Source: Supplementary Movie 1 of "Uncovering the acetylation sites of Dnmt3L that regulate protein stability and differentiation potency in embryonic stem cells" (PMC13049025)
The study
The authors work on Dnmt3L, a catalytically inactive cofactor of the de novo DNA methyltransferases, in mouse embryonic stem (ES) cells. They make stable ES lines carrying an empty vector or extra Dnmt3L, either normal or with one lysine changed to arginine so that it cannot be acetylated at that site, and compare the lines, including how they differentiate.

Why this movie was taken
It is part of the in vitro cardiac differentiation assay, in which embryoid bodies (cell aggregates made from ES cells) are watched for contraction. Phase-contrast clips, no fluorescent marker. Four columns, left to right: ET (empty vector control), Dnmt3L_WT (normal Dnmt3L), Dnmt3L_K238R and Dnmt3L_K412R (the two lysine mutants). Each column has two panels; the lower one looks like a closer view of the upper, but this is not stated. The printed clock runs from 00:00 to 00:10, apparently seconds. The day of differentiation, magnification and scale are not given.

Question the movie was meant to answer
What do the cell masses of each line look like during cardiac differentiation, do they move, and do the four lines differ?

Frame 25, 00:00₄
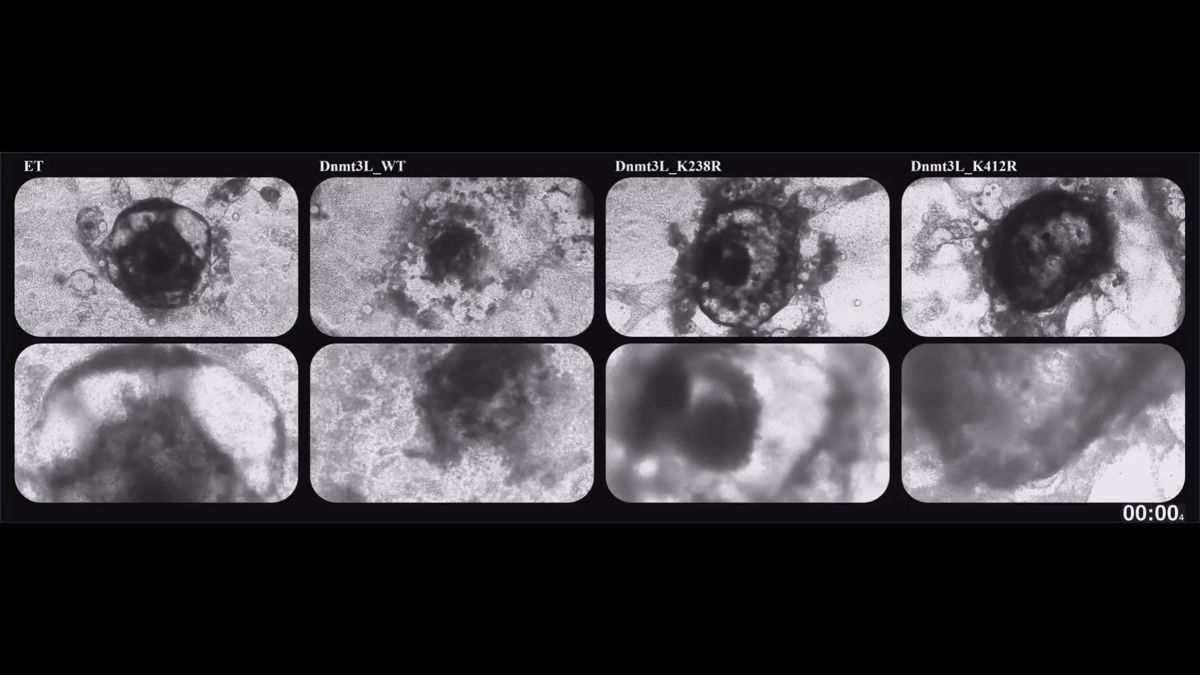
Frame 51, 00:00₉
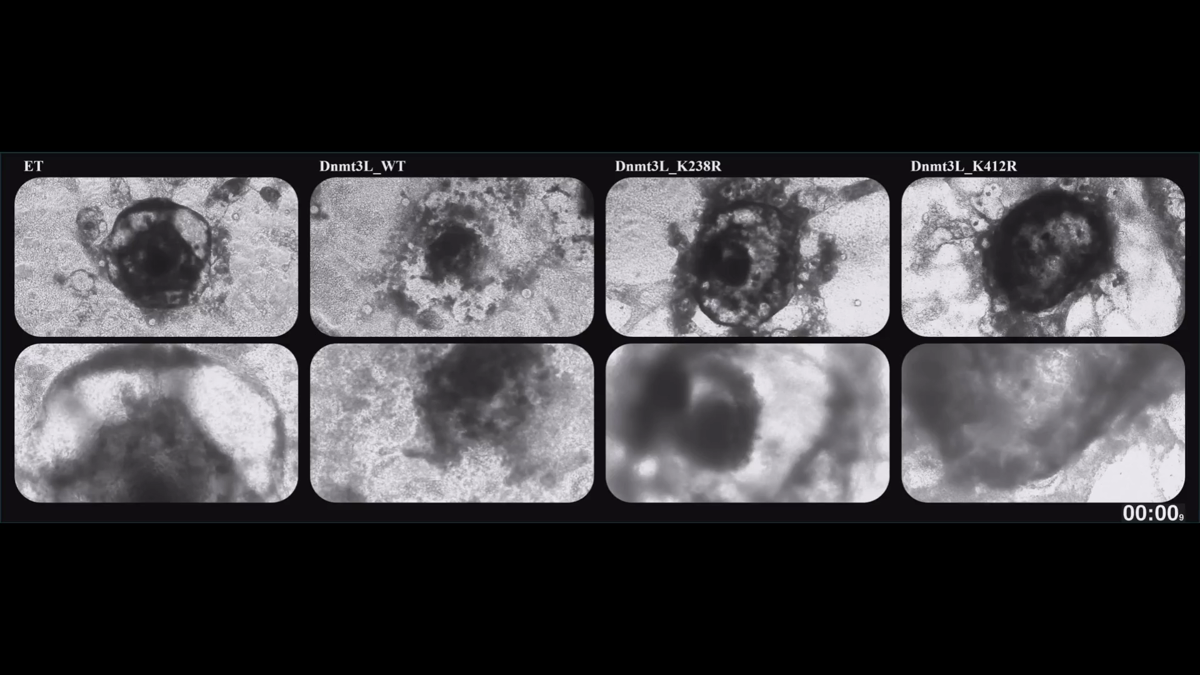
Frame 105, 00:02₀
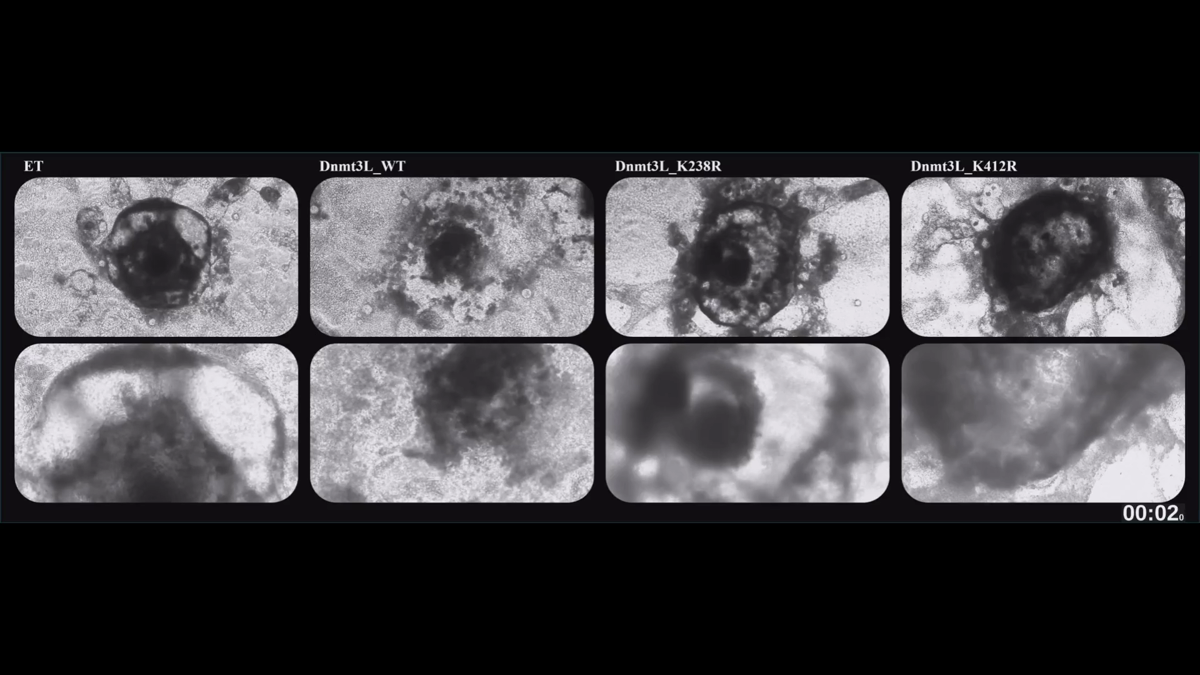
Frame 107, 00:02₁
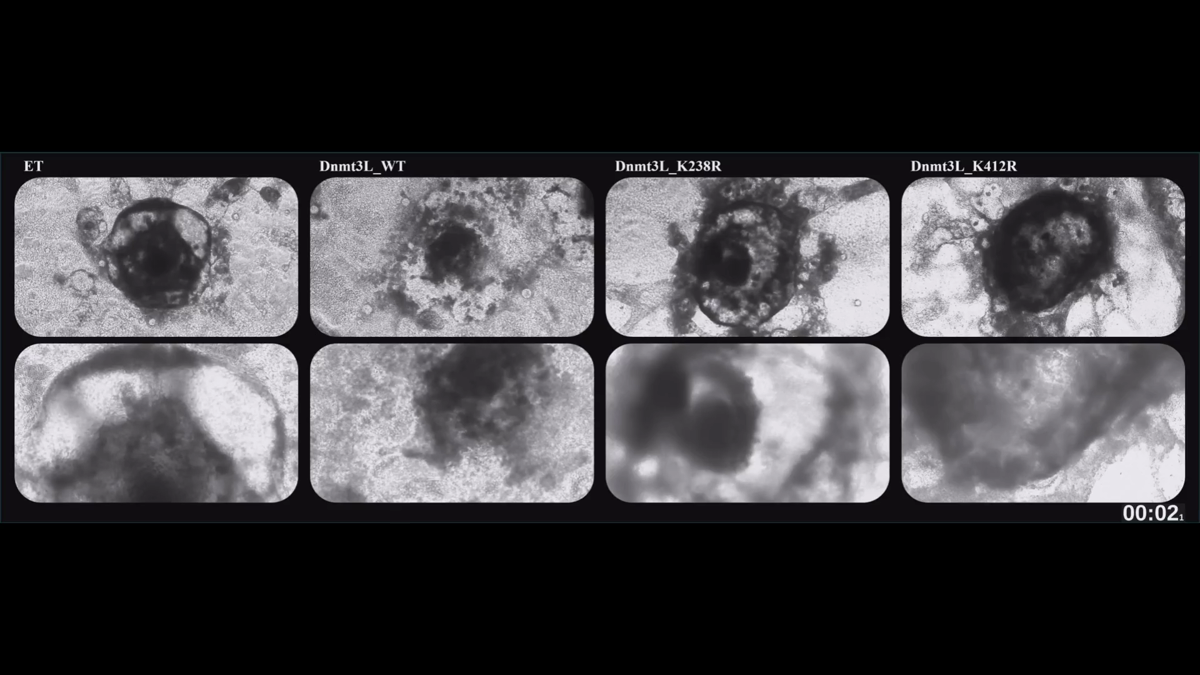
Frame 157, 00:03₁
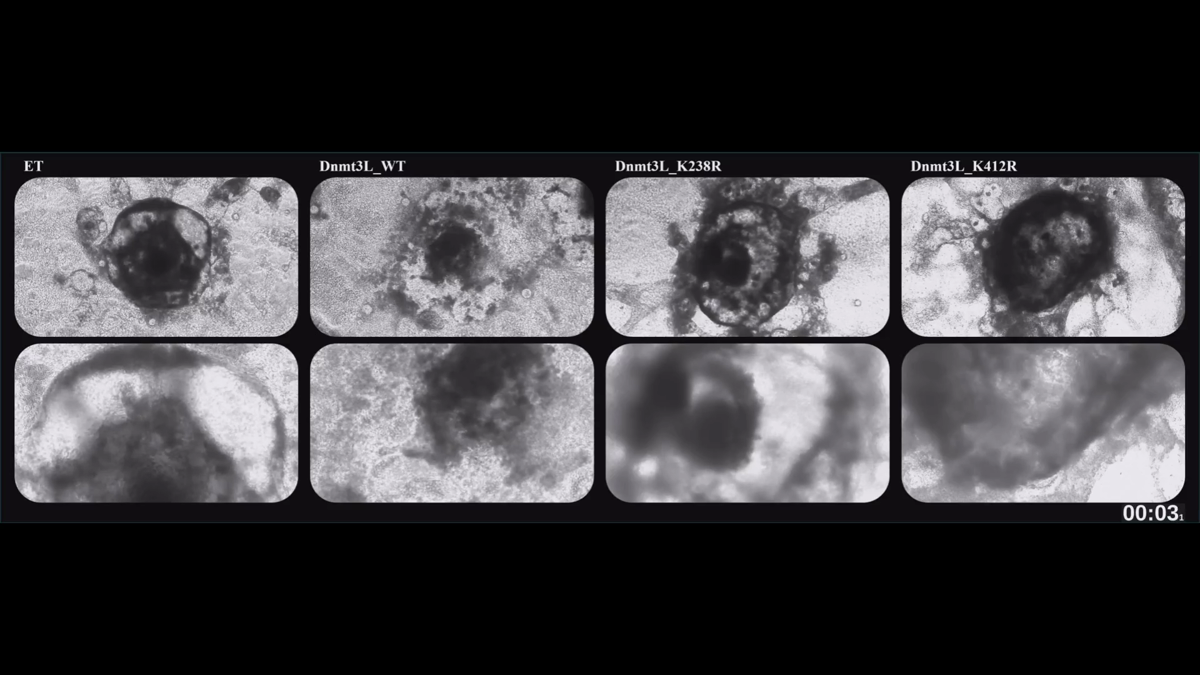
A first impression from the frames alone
The flattened WT body beats, and is the fastest of the four. Seen: the clump edge and adjacent sheet jump and return 13 times, about every 0.77 s, against about 1.0 s in the control and 2.3 to 2.4 s in both mutants. The motion was not detectable in the wider view. Established: ES-derived cardiomyocytes can beat in flat outgrowth without a cystic body. Inference: extra normal Dnmt3L may disturb three-dimensional organisation (wall, cavities) without blocking cardiomyocyte formation or pacemaking, so a beating score made by eye at low power could count such a body as silent. The rate may instead reflect the small or flat size of the contractile patch. One body cannot show a genotype effect.

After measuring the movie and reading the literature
Flattened wild-type Dnmt3L cell mass still beats
The one flat mass of differentiating cells carrying extra normal Dnmt3L shown in this movie does beat, about once every 0.77 seconds and faster than the one mass shown for each other line, but the paper already plots that such masses beat (late), and one example per line cannot show a difference in rate.

What cannot be tested comes first. The movie shows one body per line, with no cardiac marker, day or original clip speed. Cause, mechanism and any genotype effect on rate are therefore untested.

What is seen: the one flattened WT-Dnmt3L body beats. In its closer view the sheet beside and below the dark clump is displaced and returns 13 times, every 0.77 s (SD 0.02). The pattern is the same in both halves of the clip (coherence 0.98), and no other of 73 periods matches it. Left-margin textured blocks stay still while neighbouring blocks oppose one another, although a net shift is also present. The same measurement gives 1.01 s for the control body, 2.32 s for K238R and, less certainly, 2.39 s for K412R. The first reader's ranking holds for these four bodies.

One part of the observation is wrong. Motion in the wide WT view was said to be undetectable. It is about 0.06 px, against 0.7 px in the control, and single beats cannot be counted, but the 38.5-frame rhythm is present well above rival periods and block shuffles. It is absent from the control and the wide K412R view; K238R is no clean control because its third harmonic falls at the same period. A plain frame-difference trace misleads, showing a 60-frame rhythm without repeatable motion, probably video compression.

The best explanation is ordinary spontaneous contraction of ES-derived cardiomyocytes in a flat outgrowth. The paper already holds the main point: WT beating is delayed, and Fig. 6i has the WT fraction rising from about 8% on day 4 to near 100% on day 6. The movie legend is less clear. It calls all of these 'beating EBs' but contrasts WT with 'round and contractile' ones; this WT body is contractile. WT ES colonies are already flat before differentiation, so the shape may partly start there.

Could WT beating be missed by eye at low power? The small motion allows it, but the authors scored nearly all WT bodies as beating by day 6, and lower Cer1 and Pkd1l1 RNA and less Tnnt2 in teratomas support a real cardiac deficit.

Beats per minute are not reported in what I read. The control lies nearer WT than the low-expressing mutants do, so rate does not follow Dnmt3L level. The nearest related work, on Pten loss with raised Dnmt3l, reports a lower beating rate. I would not attribute the faster rate to genotype. The decisive test is blinded high-power motion analysis of many day-matched bodies per line with troponin staining.

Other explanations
1) Compression or stage artefact. For: false 47-60-frame rhythms; partial net shift. Against: 38.5-frame motion repeats spatially, leaves textured blocks still, recurs in the wide view with a different axis phase (so not a copy of the lower panel). About 2%.
2) Genotype effect on pacemaking or maturation. For: WT fastest, both mutants slow; Tbx5/TAK1 overexpression speeds EB beating. Against: 1 body per line; ET (1.01 s) lies nearer WT (0.77 s) than the low-expressing mutants (2.3-2.4 s), so rate does not follow Dnmt3L level. About 10%.
3) Small or flat patch, or lower load, sets the rate. For: WT motion lies in the thin sheet. Against: nothing; untested. About 15%; overlaps ordinary variation.
4) Unequal playback speed of the assembled clips. For: native frame rates could not be recovered. Against: wide and closer views agree for 3 of 4 lines, though both could share one scaling. About 8%.
5) WT beating under-scored by eye at low power. For: wide-view motion about 0.06 px against 0.7 px in ET, in a shrunken, compressed movie, not at the eyepiece. Against: about 100% of WT EBs were scored beating on day 6; Cer1 and Pkd1l1 RNA are lower in WT EBs and Tnnt2 area is lower in WT teratomas. About 10% that it explains a meaningful part of the day 4-5 deficit.

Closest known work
NEAREST: PMC13049025 (source, opened). Same bodies; reports that WT EBs beat, late and flat. Left as new: only the measured periods of 4 bodies, and that the WT body in the movie is plainly contractile despite the legend's contrast.
PMC8425920 (opened): Pten loss raises Dnmt3l and Dnmt3b and lowers EB 'beating rate' and cardiac markers; Dnmt3l/Dnmt3b double knockout rescues differentiation. Same direction for impaired differentiation; its lower 'rate' is opposite to the fast WT body here, unless it means fraction of EBs.
PMC10261723 (opened): EBs overexpressing Tbx5, Islet1 or TAK1 beat faster, with an alpha-MHC reporter; different regulator.
PMC10418709 (opened): trophoblast medium delays EB beating; notes assay variability; no Dnmt3L.
PMC8633008 (opened): video analysis separates EB beat frequency from contractility; toxicant.
PMC10339090 (opened): LPS raises EB contraction frequency.
PMC6326784, PMC5744947: abstracts only.

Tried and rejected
Raw frame-difference rhythm in wide views (WT 60, ET 56, K412R 47 frames) first looked like a different beat rate in the same bodies; rejected because the events share no repeatable displacement. Native frame rate from step spacing: inconclusive. Looped WT beats: frames similar but not identical; no evidence of looping. First-component analysis of wide WT missed most beats. FFT of the first component gave 38.6 frames for K238R closer view as well: third harmonic of its slow beat, so the 38.6-frame test is not a clean negative control in K238R.

